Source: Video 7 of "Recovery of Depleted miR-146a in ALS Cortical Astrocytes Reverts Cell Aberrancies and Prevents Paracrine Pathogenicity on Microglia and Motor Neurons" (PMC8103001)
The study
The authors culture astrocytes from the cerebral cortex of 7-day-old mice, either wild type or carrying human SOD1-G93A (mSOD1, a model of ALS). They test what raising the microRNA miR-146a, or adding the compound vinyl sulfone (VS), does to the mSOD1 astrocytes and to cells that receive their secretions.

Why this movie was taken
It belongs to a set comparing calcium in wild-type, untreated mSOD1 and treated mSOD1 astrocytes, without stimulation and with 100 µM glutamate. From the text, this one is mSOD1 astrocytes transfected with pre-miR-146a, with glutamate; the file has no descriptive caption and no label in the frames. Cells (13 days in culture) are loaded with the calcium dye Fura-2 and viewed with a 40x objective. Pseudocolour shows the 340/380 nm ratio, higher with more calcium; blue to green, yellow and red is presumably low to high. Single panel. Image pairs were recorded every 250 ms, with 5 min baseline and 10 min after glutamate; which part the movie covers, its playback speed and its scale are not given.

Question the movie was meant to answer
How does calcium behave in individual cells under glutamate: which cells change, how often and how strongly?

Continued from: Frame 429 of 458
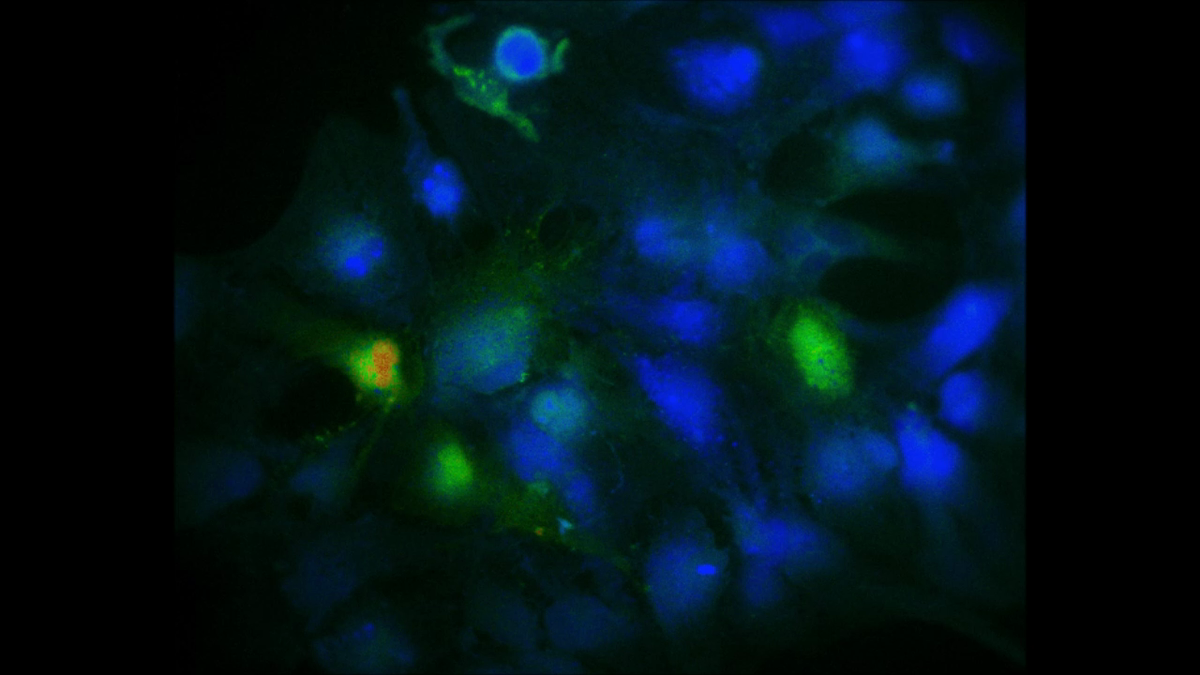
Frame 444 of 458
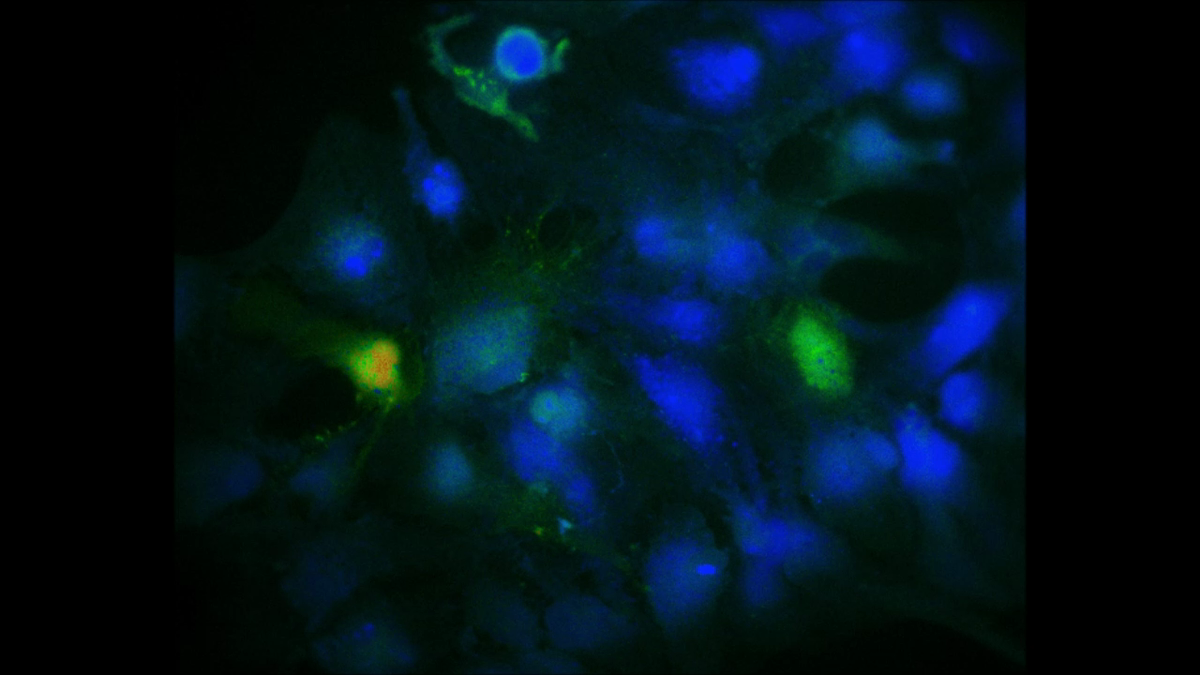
The two astrocytes that fired together near the small gap now part ways: the weaker one has largely ended its transient, while the stronger one stays high. In the weaker cell, the Fura-2 ratio drops across the soma to only modestly above rest, and the veil joining it to its far lamella thins, leaving a raised patch there. SERCA and plasma-membrane extrusion have probably overtaken a brief somatic release, with clearance slower, or entry lingering, at the periphery, as after this cell's first rise.

In the stronger cell, the somatic peak eases slightly while the ratio rises further out in its broad lamella. That outward spread suggests IP3 receptor release passing along the cell, helped by diffusion, although late local entry is possible.

The large flat cell and the thin cytoplasm beyond it stay raised with only a trace of decline, and no further soma is recruited. If local signalling linked this cluster, it stayed confined; a shared trigger remains possible. The lower responder eases only slightly, and the small astrocyte remains moderately raised.

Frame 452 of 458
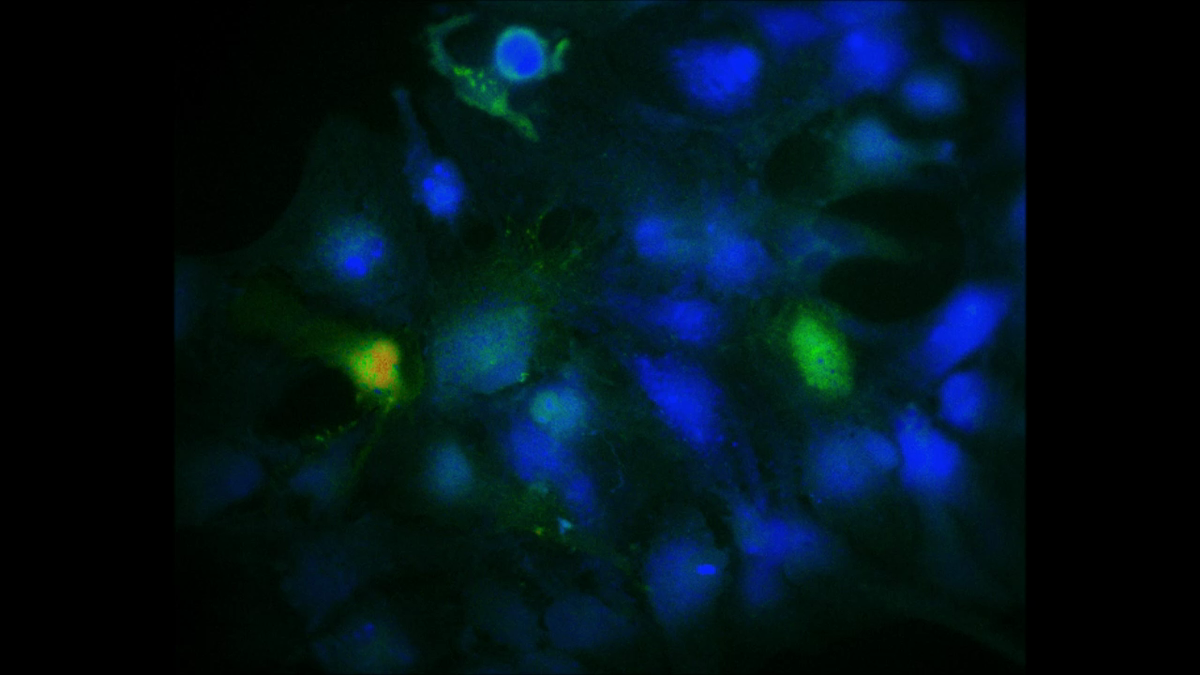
No astrocyte visibly changes its calcium over this interval. The strongly firing cell by the small gap keeps its high somatic Fura-2 ratio and raised lamella, the lower responder stays well above rest, and the small astrocyte remains moderately raised, while most other somata stay low. Because the movie holds images, this stillness may simply be one time point shown repeatedly, so it is not evidence that release or entry is balancing the pumps in these cells.

The sheet is still unevenly active near the movie's end. One cell is in a recent, strong transient, another is late in a prolonged second one, and most are near baseline. That mix continues to favour responses set largely by each cell, with at most local coupling. Without the mutant and wild-type comparisons, it cannot be attributed to miR-146a.

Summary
These mutant-SOD1 astrocytes keep cytosolic calcium low by pumping it into the ER and out of the cell. Glutamate can raise it, probably through mGluR5, IP3 and ER release, with store-operated entry prolonging the rise. Here activity was sparse and mostly cell by cell. A cell at the top edge was already raised at frame 1 and fell steeply by 54. The upper and lower responders rose at 9. The upper recovered by 84, fired again, more weakly, at 114, and rose faintly from 339 to 384; the lower held a plateau that ended between 99 and 129. The cell beyond the upper responder showed a process signal at 189, then a whole-cell transient at 234. The soma below the lower responder fired at 279 and again, more weakly, at 399. The lower responder's second transient filled the cell at 294 and was still well raised at the end. A soma near the small gap rose modestly at 249 and strongly at 429, when the cell beside it fired too; the first had nearly recovered by 444, while the other stayed high, with a somatic ratio matching the lower responder's first peak.

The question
The movie answers this partly. A minority of astrocytes clearly changed; most somata stayed near baseline. At least four rose twice: the upper responder (9, 114), the lower responder (9, 294), the soma below it (279, 399) and a soma near the small gap (249, 429). Two showed one full transient (234, 429). The small astrocyte beside the flat cell made repeated low rises (near 144, 189, 249, 294, 339, 399 and 429). Strength ranged from faint to the near-maximal peaks at 24, 294 and 429, and duration from one displayed image to a plateau of more than ten. Only about 31 distinct images are shown, each held for 15 frames, and the time between them is unknown, so real frequencies, onset speeds and calcium concentrations cannot be obtained. Glutamate's onset is unmarked and some activity precedes frame 1, so no response can be tied to it. Other movies of the set ranged from almost silent to active, but without condition labels they do not show what miR-146a changed.

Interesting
The lower responder held long plateaus twice while its neighbour's transients were short. In other cultured cortical astrocytes, mGluR5 stimulation gives peak–plateau responses in protoplasmic cells and oscillations in stellate ones [PMC10886878], so the two may differ in state. Stronger store-operated entry or slower pumping is another possibility; spinal SOD1-G93A astrocytes have more of the first and less SERCA2 [PMC6829245]. I am confident of the difference, not of its cause. Removing external calcium, blocking Orai channels or inhibiting SERCA in single-cell recordings would help separate these.

Peripheral signals sometimes preceded somatic firing: a process and lamella at 189 before the soma at 234, a lamella at 414 before its soma at 429, and a slender process from 384 before the neighbouring soma at 429. At 249, though, soma and lamella rose in the same image. Processes may be initiation sites. Confidence is moderate, because ownership is inferred from continuity. Faster imaging with a membrane-targeted indicator, plus local glutamate or IP3 uncaging, would test it.

In the lower responder, an oval that is probably the nucleus read lowest at rest and highest at both peaks (24, 294), and the second rise appeared around it (279) before filling it. Nuclear calcium might then drive CREB-dependent transcription only during strong events. Confidence in the reversal is high, but low in its meaning: Fura-2 may behave differently in the nucleus, and trapped dye may flatten the cytoplasmic ratio. Confocal imaging with nuclear and cytosolic indicators, followed by phospho-CREB staining, would decide.

